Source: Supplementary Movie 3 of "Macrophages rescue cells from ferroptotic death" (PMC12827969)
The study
The authors induce ferroptosis, an iron-dependent form of cell death driven by lipid peroxidation, in human cell lines with a 1 h pulse of the GPX4 inhibitor RSL3. They wash the drug out, culture the cells with or without macrophages or the ferroptosis inhibitor ferrostatin-1, and follow their fate.

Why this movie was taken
It is labelled the control, BeWo (human placental choriocarcinoma) cells not treated with RSL3. Companion movies show RSL3, added macrophages, or both. The caption lists no macrophages here; in the co-cultures they carry a red CellTrace dye. The image is a single grey transmitted-light panel from an IncuCyte live-cell imager; the paper does not explain the few tiny coloured specks. The printed clock runs from 0 h to 25 h 30 min, with about 34 distinct frames (roughly 45 min apart, estimated). The field is 1.75 x 1.29 mm; scale bar 400 µm.

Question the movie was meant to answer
How do the shape, number and arrangement of BeWo cells behave over about a day without ferroptosis induction?

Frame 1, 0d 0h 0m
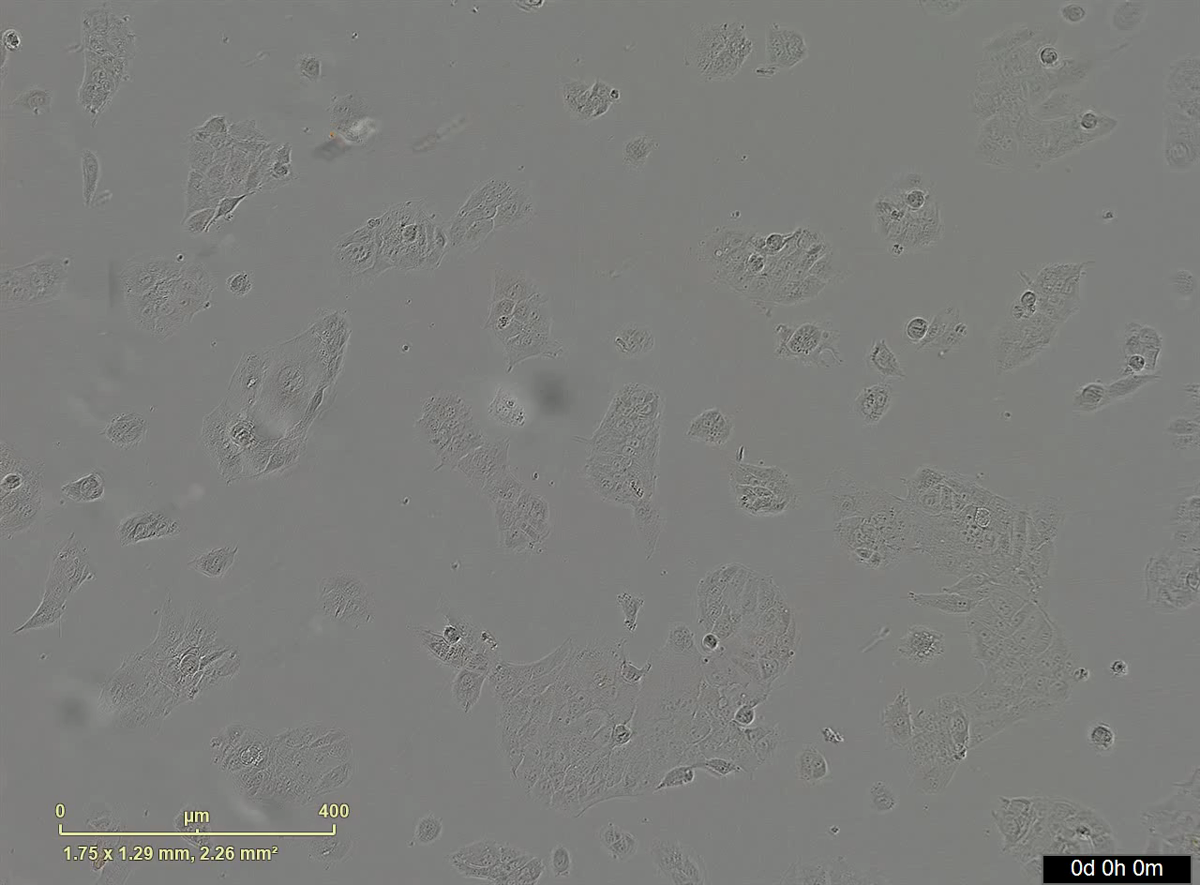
BeWo cells are trophoblast-derived cancer cells that keep an epithelial habit: they grip the substrate, spread, and hold their neighbours through adhesion molecules such as E-cadherin, so they normally grow as cohesive islands that enlarge by division and by marginal cells crawling outward. Their membranes are rich in oxidisable lipids, and GPX4 uses glutathione to reduce lipid hydroperoxides before iron can drive a damaging chain reaction. RSL3 disables that protection in the companion movies; here GPX4 has not been inhibited, so this culture sets the baseline of growth, movement and spontaneous death against which ferroptosis and any macrophage effect must be judged.

At the start the cells are attached and mostly well spread, in islands of a few to several dozen cells with single cells and wide bare substrate between them, so there is ample room to expand. In the close-up, cells in the islands lie flat with visible nuclei and shared borders, and some marginal cells are drawn out into spindles or points, suggesting traction on the substrate. A minority are compact, rounded and strongly refractile, often sitting on or within islands. These could be mitotic, incompletely spread or dying; one unlabelled frame cannot separate these, but whether they divide, flatten or break up later should.

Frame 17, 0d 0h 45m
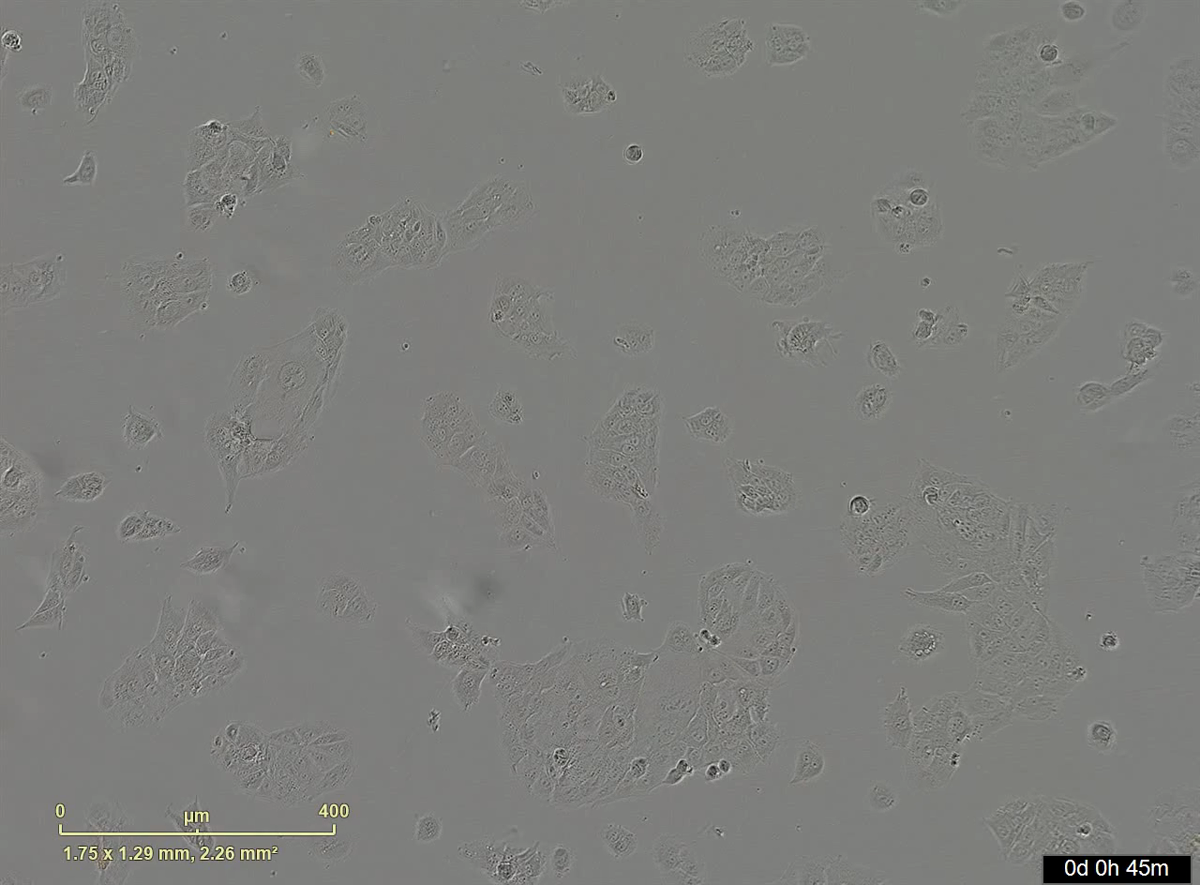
The islands keep their footprint while individual cells change shape, the dynamic baseline expected of adherent cells with GPX4 left active. At one island's lower margin a cell has pushed out a long, tapering process onto bare substrate, and a few solitary cells have changed outline. These shifts probably reflect actin-driven protrusion and adhesion turnover. Borders and nuclei look crisper in many islands, but a focus change could explain that, so I would not read it as stronger junctions.

Rounding goes both ways. A flat solitary cell in the upper centre is now compact and refractile, as in mitotic entry, though early death or detachment could look the same. The prominent round cells in the upper-central island and the lower-left island are no longer evident, so they have flattened, divided or left. Elsewhere, compact bodies now sit in pairs or small clusters, which could be daughters or fragments; respreading would favour division. There is no field-wide swelling or loss of attachment.

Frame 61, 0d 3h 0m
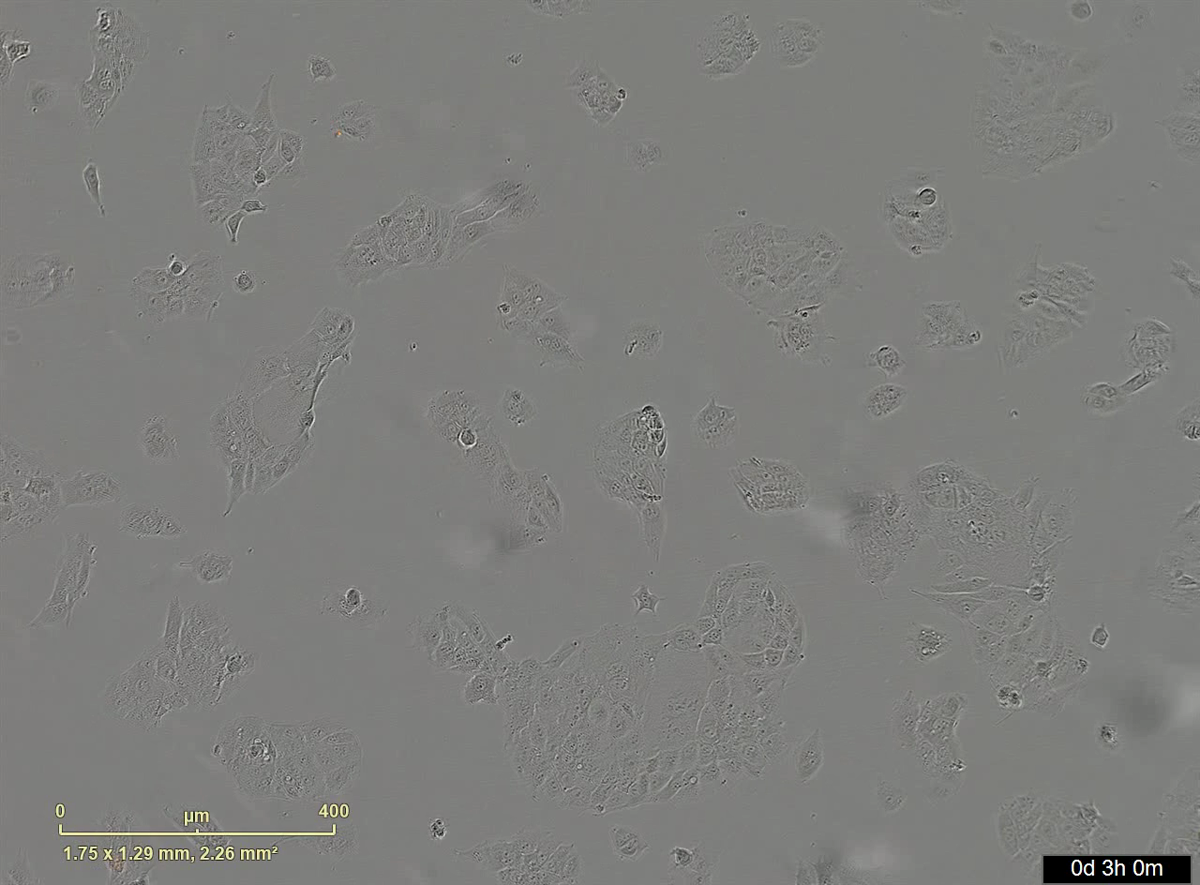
BeWo cells are proliferating and remodelling their islands, as expected with GPX4 active. The solitary upper-central cell that rounded at 45 min became a two-lobed doublet by 1 h 30 min, then flattened by 2 h 15 min, so its rounding was very probably mitotic rather than early death. The round cell at the left edge of the large right-hand island followed the same course. Cortical actomyosin tension normally rounds a cell while the spindle separates chromosomes; daughters then rebuild adhesions and spread. New rounded cells have appeared, including one in the elongated central island and one in the small group below it, but their fate is open.

One cell takes a different path. An isolated cell near the bottom edge, flat until 1 h 30 min, broke into a cluster of dark lobes by 2 h 15 min and is now a smaller, coarse knot with no spread edge, which probably marks spontaneous death.

Neighbouring groups are also making contact. The ragged cell cluster below the upper-right-central island now touches it, and a cell at the far left abuts its neighbouring island, perhaps allowing new cadherin junctions. In the ring-like island, one flank has drawn into a thin strand, probably under contractile tension, without wholesale detachment.

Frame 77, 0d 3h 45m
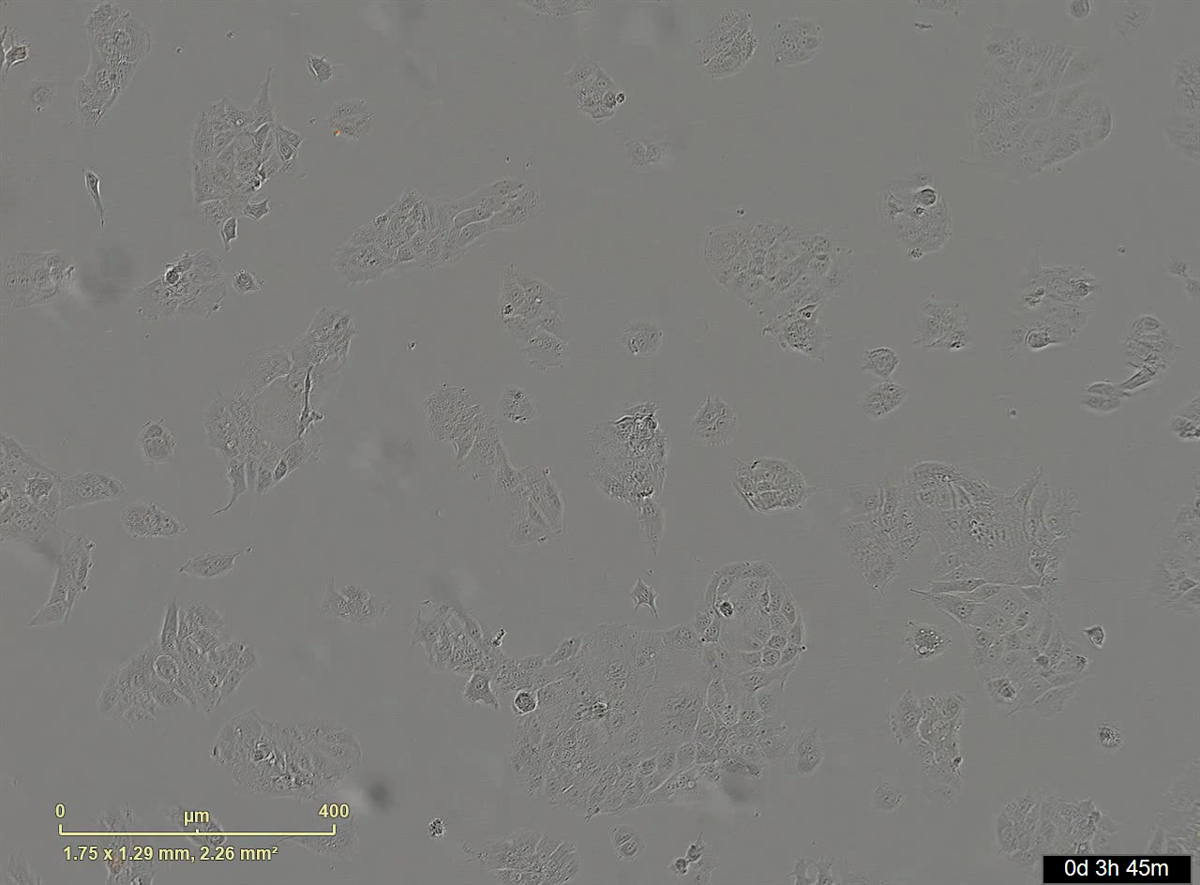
The BeWo culture is still cycling and spreading, with compact cells rejoining the monolayer rather than breaking up. The round cell in the elongated central island is gone without obvious debris, so it probably divided or flattened, though detachment is not excluded. At the lower margin of the large right-hand island, a compact, lobed body has become a flatter, angular cell or pair. The round cell at that island's waist has also gone, leaving spread cells there. This fits adhesion rebuilding after mitosis, but I cannot count daughters. New rounded cells in the large lower island and the lower-left island are probably entering mitosis.

Edge motility continues: a solitary cell beside the right-hand island has changed from compact to triangular, probably through actin-driven protrusion. Two small neighbours above that island now nearly touch. The isolated, vesicle-rich cell beside it stays attached and intact, so its granularity alone is not evidence of death. The ring-like island keeps its taut strand, and there is no widespread loss of cells.

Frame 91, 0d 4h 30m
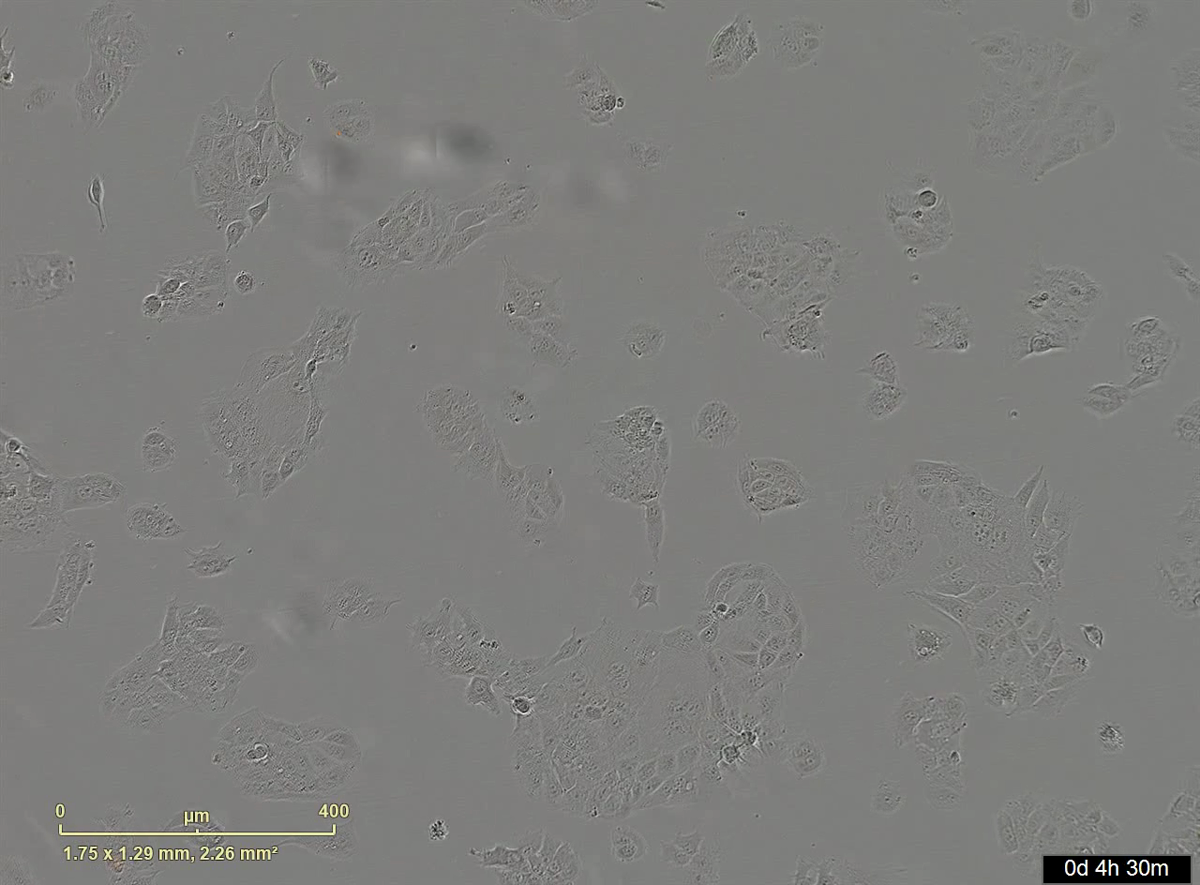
The BeWo cells keep cycling between rounded and spread states, and more of the compact cells resolve by flattening. The round cell in the lower-left island has merged into the sheet, and the compact bodies near the bottom edge, possible fragments earlier, have become spread, angular cells. This favours respreading, probably after division, over breakup. The round cell at the large lower island's left edge has also become less spherical.

New rounding continues: a compact cell appears at the margin of the small upper-left island, and its solitary neighbour has withdrawn its protrusion. On the right side of the large lower island, cells have contracted into dark, spiky bodies. The spikes are probably retraction fibres, consistent with mitotic rounding, though injury is possible.

In the ring-like island, the taut strand has given way to a broader flank cell with a compact body above it, while the lower tapering process has retracted. That suggests tension and adhesion were redistributed without rupturing the ring.

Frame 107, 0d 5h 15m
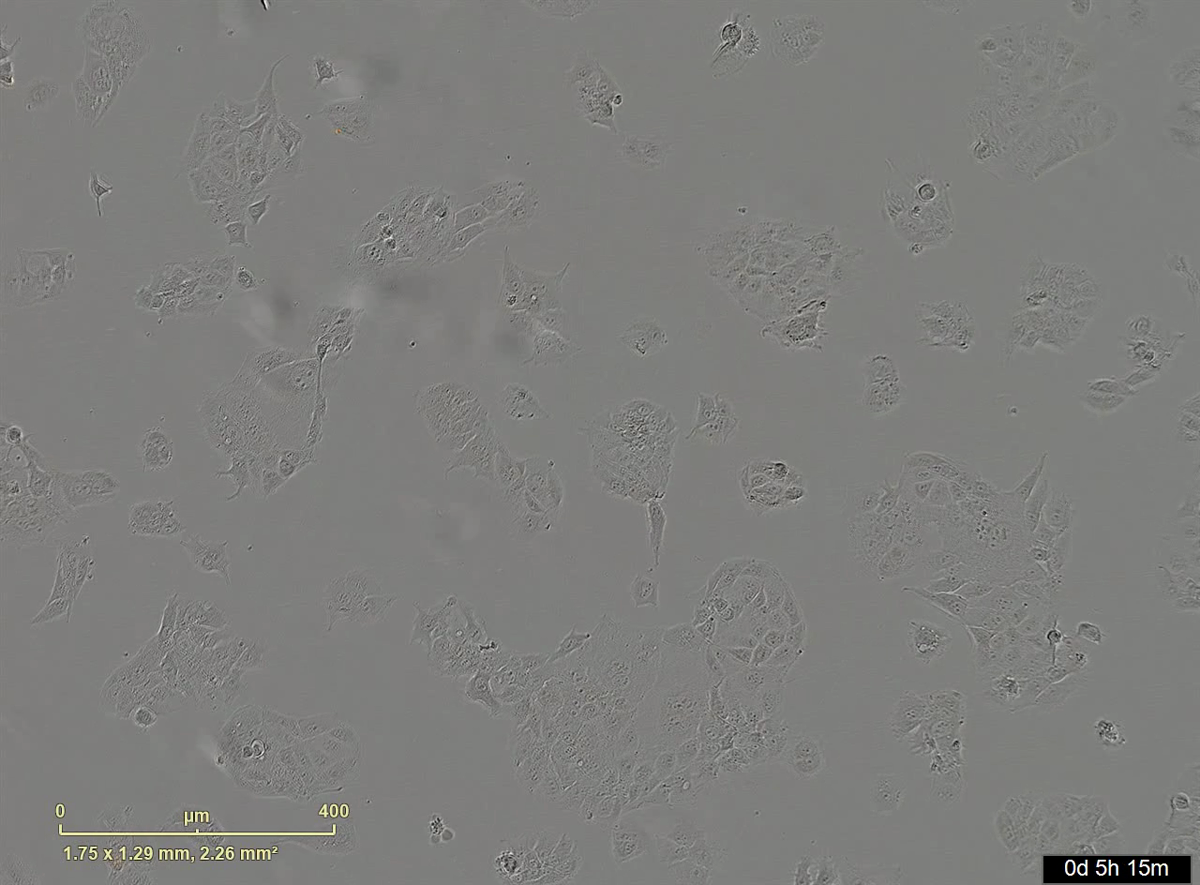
The BeWo cells keep resolving their contractions by respreading, which argues against injury in the most ambiguous case. The dark, spiky bodies on the right of the large lower island have flattened back into the sheet, so their spikes were probably retraction fibres left by reversible rounding, perhaps mitosis. The compact cell at its left edge has also rejoined the monolayer. In the elongated island above centre, a refractile adjacent pair could be new daughters, but I did not see the split.

In the ring-like island, the flank has again narrowed to a taut strand. The broad cell inside the ring is not a newcomer: its large nucleus, with several nucleoli, lay in the open interior until 2 h 15 min, was squeezed against the contracting flank from 3 h to 4 h 30 min, and now sits clear of it again. The small cells therefore form a contractile border around one giant cell. The lower margin extends branched processes.

New compact cells appear below the lower-left island and within the lower part of the large right-hand island. Near the bottom edge, the collapsed isolated cell now carries pale, round blisters, as a leaking or swelling membrane would form, so sporadic death is likely, with no wave of loss.

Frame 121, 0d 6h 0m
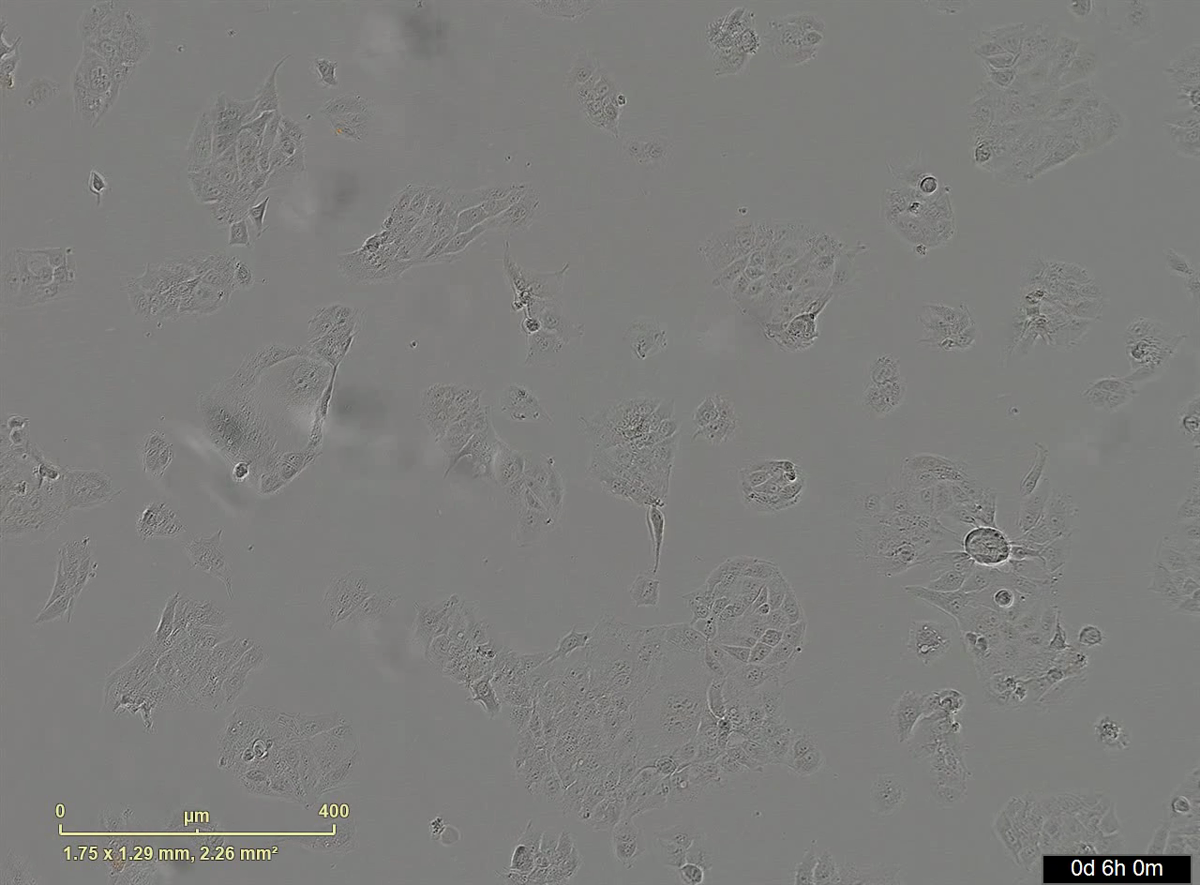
A giant BeWo cell has rounded up in the middle of the large right-hand island. The broad, granular patch there has become a refractile sphere roughly 65 µm across, several times larger than the other round cells, with neighbours and fibres stretched towards it like spokes. It is probably polyploid or multinucleate, since BeWo cells can fuse into syncytia. Actomyosin contraction has overcome its spread adhesions while some attachments still hold. Abnormal mitosis would explain this, but so would detachment or death; respreading or division should decide. Below it, another cell has rounded, as has the solitary cell beside the island.

In the ring-like island, the lower cell with branched processes has apparently retracted into a ball, while the taut flank persists. The compact cell below the lower-left island has become spiky and irregular, consistent with partial respreading. Near the bottom edge, the suspected dying body now carries a larger pale blister, strengthening the case for isolated spontaneous death.

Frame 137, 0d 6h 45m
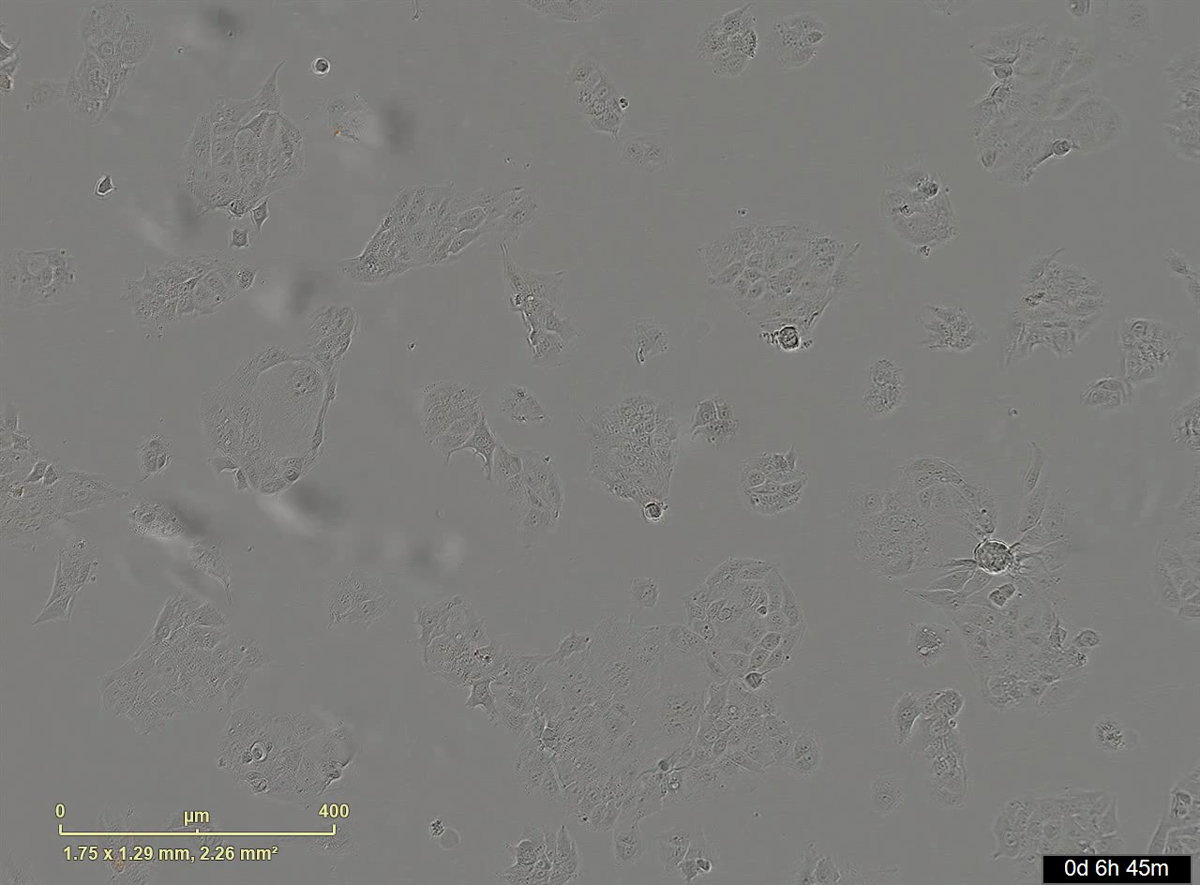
The ball at the lower edge of the ring-like island has been replaced by two small, angular, adjacent cells, so its retraction was very probably mitotic rounding, with the daughters already re-adhering. Inside the ring, the broad flat cell keeps its single large nucleus with several nucleoli, suggesting a polyploid cell. The flank strand is looser, with distinct cell bodies along it.

The giant cell in the large right-hand island has neither respread nor visibly divided. It has tightened to roughly 55 µm and looks more textured, but its refractile rim is unbroken and fibres still tether it to neighbours, with no fragments around it. A prolonged or abnormal mitosis fits, and early death is not excluded. The round cell below it has become a notched, two-lobed body, consistent with cytokinesis.

New rounding continues: the cell trailing below the central island has withdrawn its long process and balled up at the island's tip, a solitary upper-left cell has rounded, and so has a contracted cell at the lower tip of the upper-right-central island. All could be entering mitosis. The suspected dying body near the bottom edge is unchanged, so loss remains sporadic.

